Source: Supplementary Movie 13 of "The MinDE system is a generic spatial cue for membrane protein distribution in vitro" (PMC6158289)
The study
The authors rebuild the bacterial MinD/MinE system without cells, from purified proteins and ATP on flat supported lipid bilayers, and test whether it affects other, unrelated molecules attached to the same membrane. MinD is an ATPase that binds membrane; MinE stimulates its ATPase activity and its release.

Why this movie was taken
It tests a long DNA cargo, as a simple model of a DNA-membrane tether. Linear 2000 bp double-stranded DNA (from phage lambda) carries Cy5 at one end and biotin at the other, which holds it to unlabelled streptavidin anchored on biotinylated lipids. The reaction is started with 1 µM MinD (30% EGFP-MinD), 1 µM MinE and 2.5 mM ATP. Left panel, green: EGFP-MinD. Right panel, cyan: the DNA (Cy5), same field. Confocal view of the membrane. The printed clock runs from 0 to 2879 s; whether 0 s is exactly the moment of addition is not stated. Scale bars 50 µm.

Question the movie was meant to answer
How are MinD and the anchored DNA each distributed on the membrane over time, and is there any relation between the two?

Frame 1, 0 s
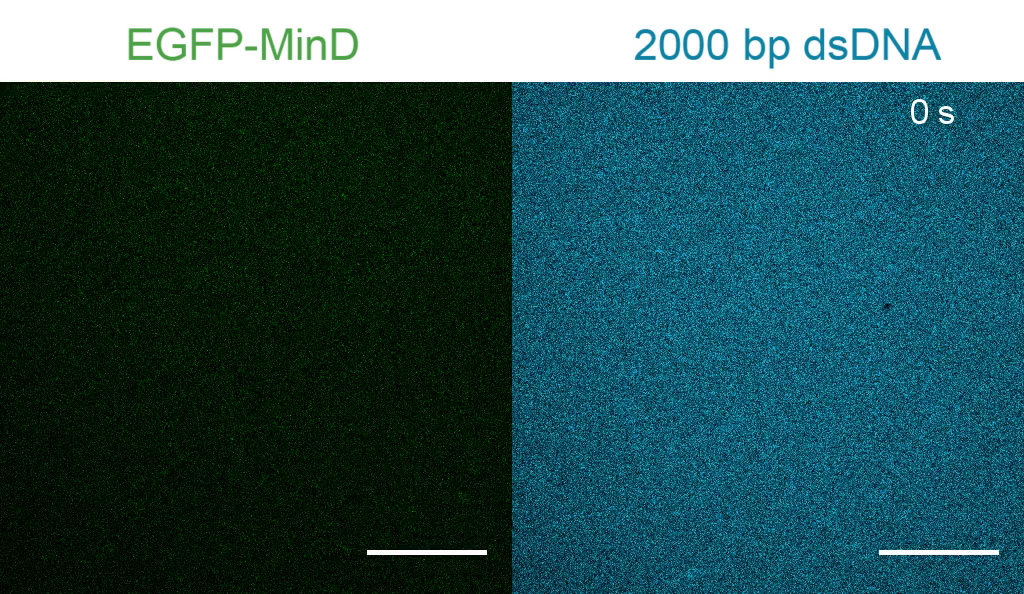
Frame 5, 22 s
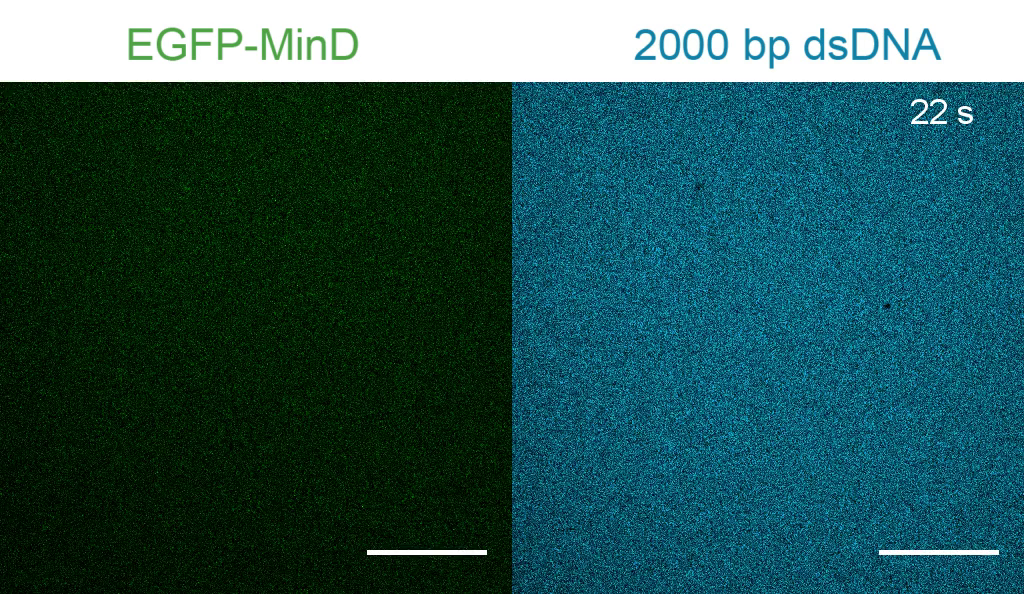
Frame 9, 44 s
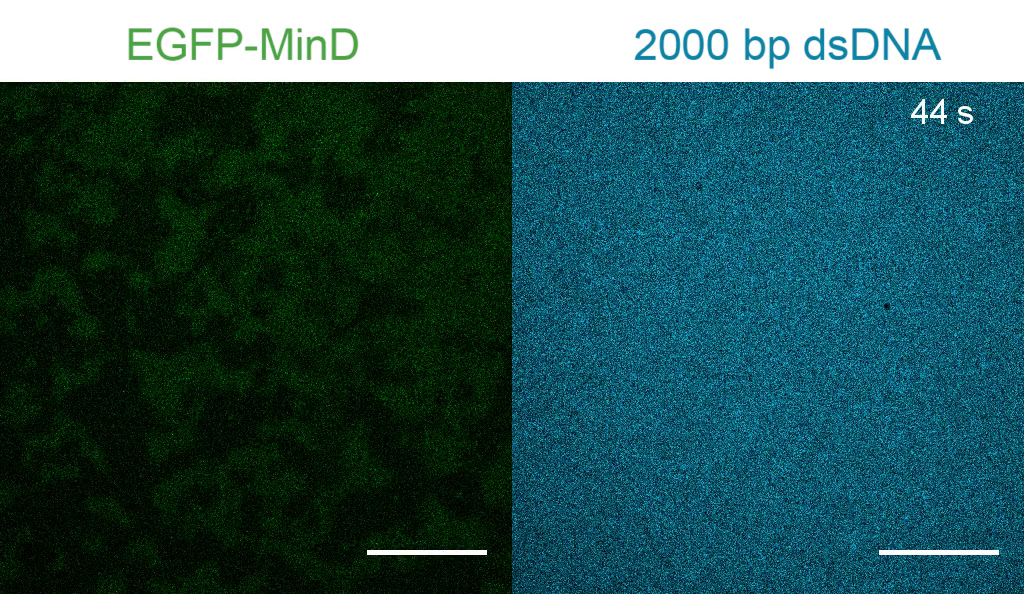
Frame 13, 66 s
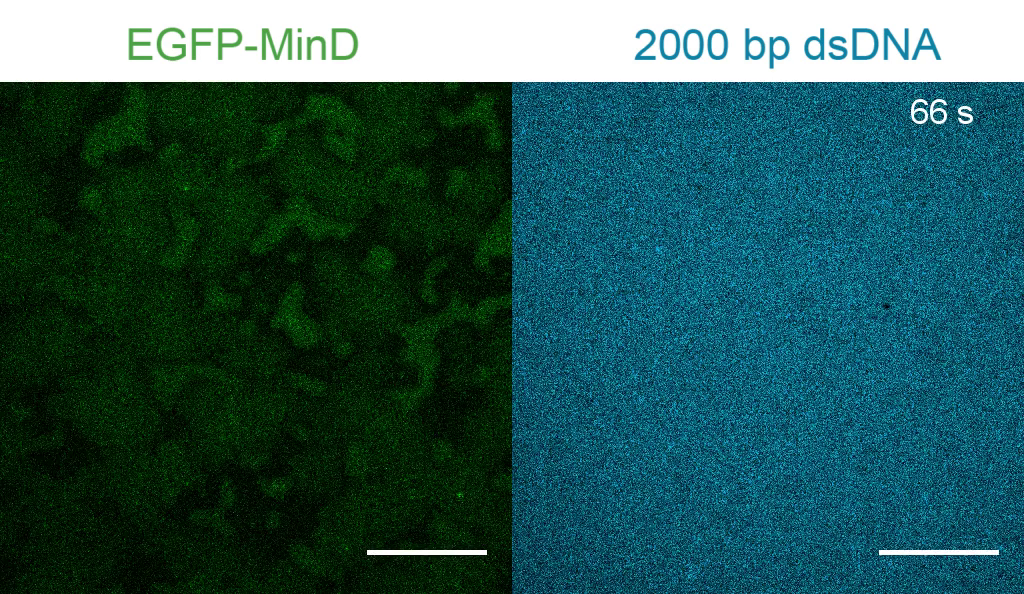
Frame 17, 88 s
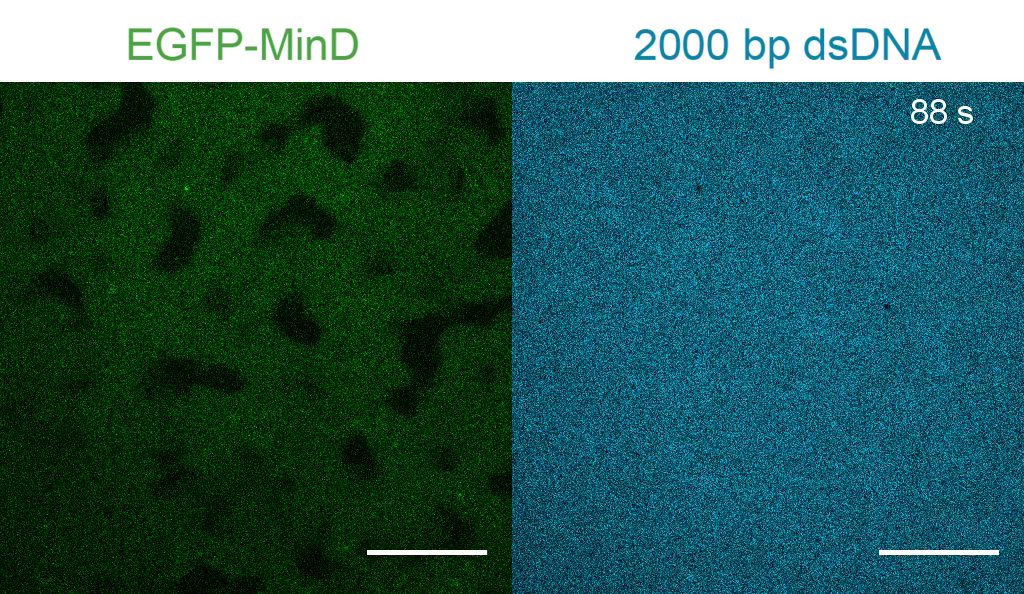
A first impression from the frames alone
The early DNA reversal may be too fast for sideways transport, suggesting two mechanisms. Measured in the notes: DNA goes from 2.5% poorer to 3-4% richer over the old islands between 66 and 77 s, at low MinD density and before travelling waves exist. Seen in frames: the islands are roughly 10 µm across or more. Inference: if an anchor diffuses near 1 µm²/s (an assumed value), it would cross about an island's half-width in 10 s, so sideways exchange is only just possible and would fail for slower anchors. A change in Cy5 height or brightness under MinD needs no transport and could follow MinD at once. The later difference ahead of and behind troughs still favours transport, so an early optical or conformational response and a later displacement could coexist.

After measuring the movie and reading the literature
Early DNA reversal fits sideways movement alone
When the first patches of MinD on the membrane swap places with the gaps, the anchored DNA swaps the opposite way within about 10 seconds, and in this one movie sideways movement of the DNA describes the swap better than any instant change in its brightness.

What could not be tested comes first: there is no FRAP, no Cy5 at the anchored end and no z-stack, so the cause and the true diffusion rate are inferred. The edge-first test named by the reader was run and is inconclusive.

The first reader saw anchored DNA turn from poor to rich over the first MinD islands within about 11 s, and asked whether that is too fast for movement along the membrane, so that an instant optical or conformational change might act first.

The reversal is real in this movie. DNA is even within 0.3% before the islands, 5.1% poorer inside them at 56 s, 2.1% poorer at 67 s and 2.8% richer at 78 s, with errors near 0.3%; it repeats in the next cycle. Early inverse islands occur in 2 of 2 testable other movies (300 bp DNA and labelled streptavidin); a third starts too late.

Does depletion enter from the edge? At 44 s the cores are richer than a local response predicts in 16 of 23 large islands, by 0.90 ± 0.51%, which is weak; a first segmentation had given a stronger value. The 300 bp movie shows no such effect (4 of 10). Cores do lag later: in 17 of 23 islands at frame 13, and 7 of 11 at frame 29, they are poorer than predicted.

Stronger evidence comes from whole-movie fits. Drift-diffusion driven by the measured MinD beats the best lagged or blurred local model in 93 of 100 tiles over frames 9-40, and in 62 of 100 over the early frames 9-20. With both terms free the local share is 0.02, interval -0.02 to 0.04. Synthetic data were assigned correctly in four of four cases. The field mean does not fall as MinD rises, as dimming would require, although focus drift of 1-4% weakens this. Streptavidin labelled on the anchor does the same without DNA, favouring transport 51.5 to 28.7%, so the DNA's free end is not needed for the effect.

Against this reading: 300 bp DNA separates the models only narrowly (22.1 vs 20.8%), and small local shares (0.15 and 0.13) remain in the two other movies. The fitted rate, about 4-12 µm2/s, is high for an anchored coil and about ten times that of streptavidin, from one movie each.

The source paper already explains cargo motion as lateral transport and shows early inverse streptavidin islands (Fig. 3a, Supplementary Fig. 8a); it does not analyse the early DNA reversal (Fig. 6c, Supplementary Fig. 8g). The observation stands; a second mechanism is not supported, though a minor one is not excluded.

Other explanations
A. Instant local Cy5 dimming or height change as sole cause: about 3%. For: mean DNA reverses within about one frame of MinD, edge-first evidence is weak. Against: model fits, field mean, labelled streptavidin.

B. Local response with a lag, or unbinding and rebinding: about 5%. Best lag 2-3 s, still worse than transport; unbound DNA was washed out.

C. Two mechanisms, as proposed: about 12% for a minor local part. Share about zero for 2000 bp. Against my reading: in 300 bp DNA the fitted local share is 0.15 (0.09-0.34) and in streptavidin 0.13 (0.12-0.14), both above zero, and for 300 bp the best local model is close to transport (20.8 vs 22.1%). Field means do not show dimming (300 bp 0.011 ± 0.027, streptavidin +0.039 ± 0.005% per count, within-field about -0.25 and -0.29), so model misfit is more likely.

D. EGFP bleed-through: excluded by sign and by alternating illumination.

E. Static pattern or processing artefact: excluded for the contrast, which is zero before the islands and reverses twice.

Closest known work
PMC6158289 (opened; source paper) is the nearest and the only paper opened. Same: lateral transport of anchored cargo, early inverse streptavidin islands, DNA anticorrelated with waves. Left as new: only the timing, edge and model tests of the early DNA reversal, which end in an ordinary explanation.

PMC9363008 (search hit, not opened): theory of ATPase-driven cargo transport by chemophoresis.

PMC7986748 (search hit, not opened): MinDE deform flat vesicles; a different effect.

Later work on diffusiophoretic MinDE transport is recalled from memory only; searches did not find it and a guessed id was not in the open collection.

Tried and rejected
First island mask included the scale bar, giving a false +1.8% baseline; seen in the map, removed. A script stopped on a format error, rerun. The frame 9 edge-first result looked like 2.5 sigma but fell to 1.8 sigma with a second segmentation and did not repeat in 300 bp DNA, so it is no longer used as proof. Slow transport (D 1-4) plus a local term: best mixed fits 3.47-3.96%, below transport alone at D = 8 (4.05%). Blurring MinD did not rescue the local model. Lag versus island size is confounded, as MinD also leaves large cores later.

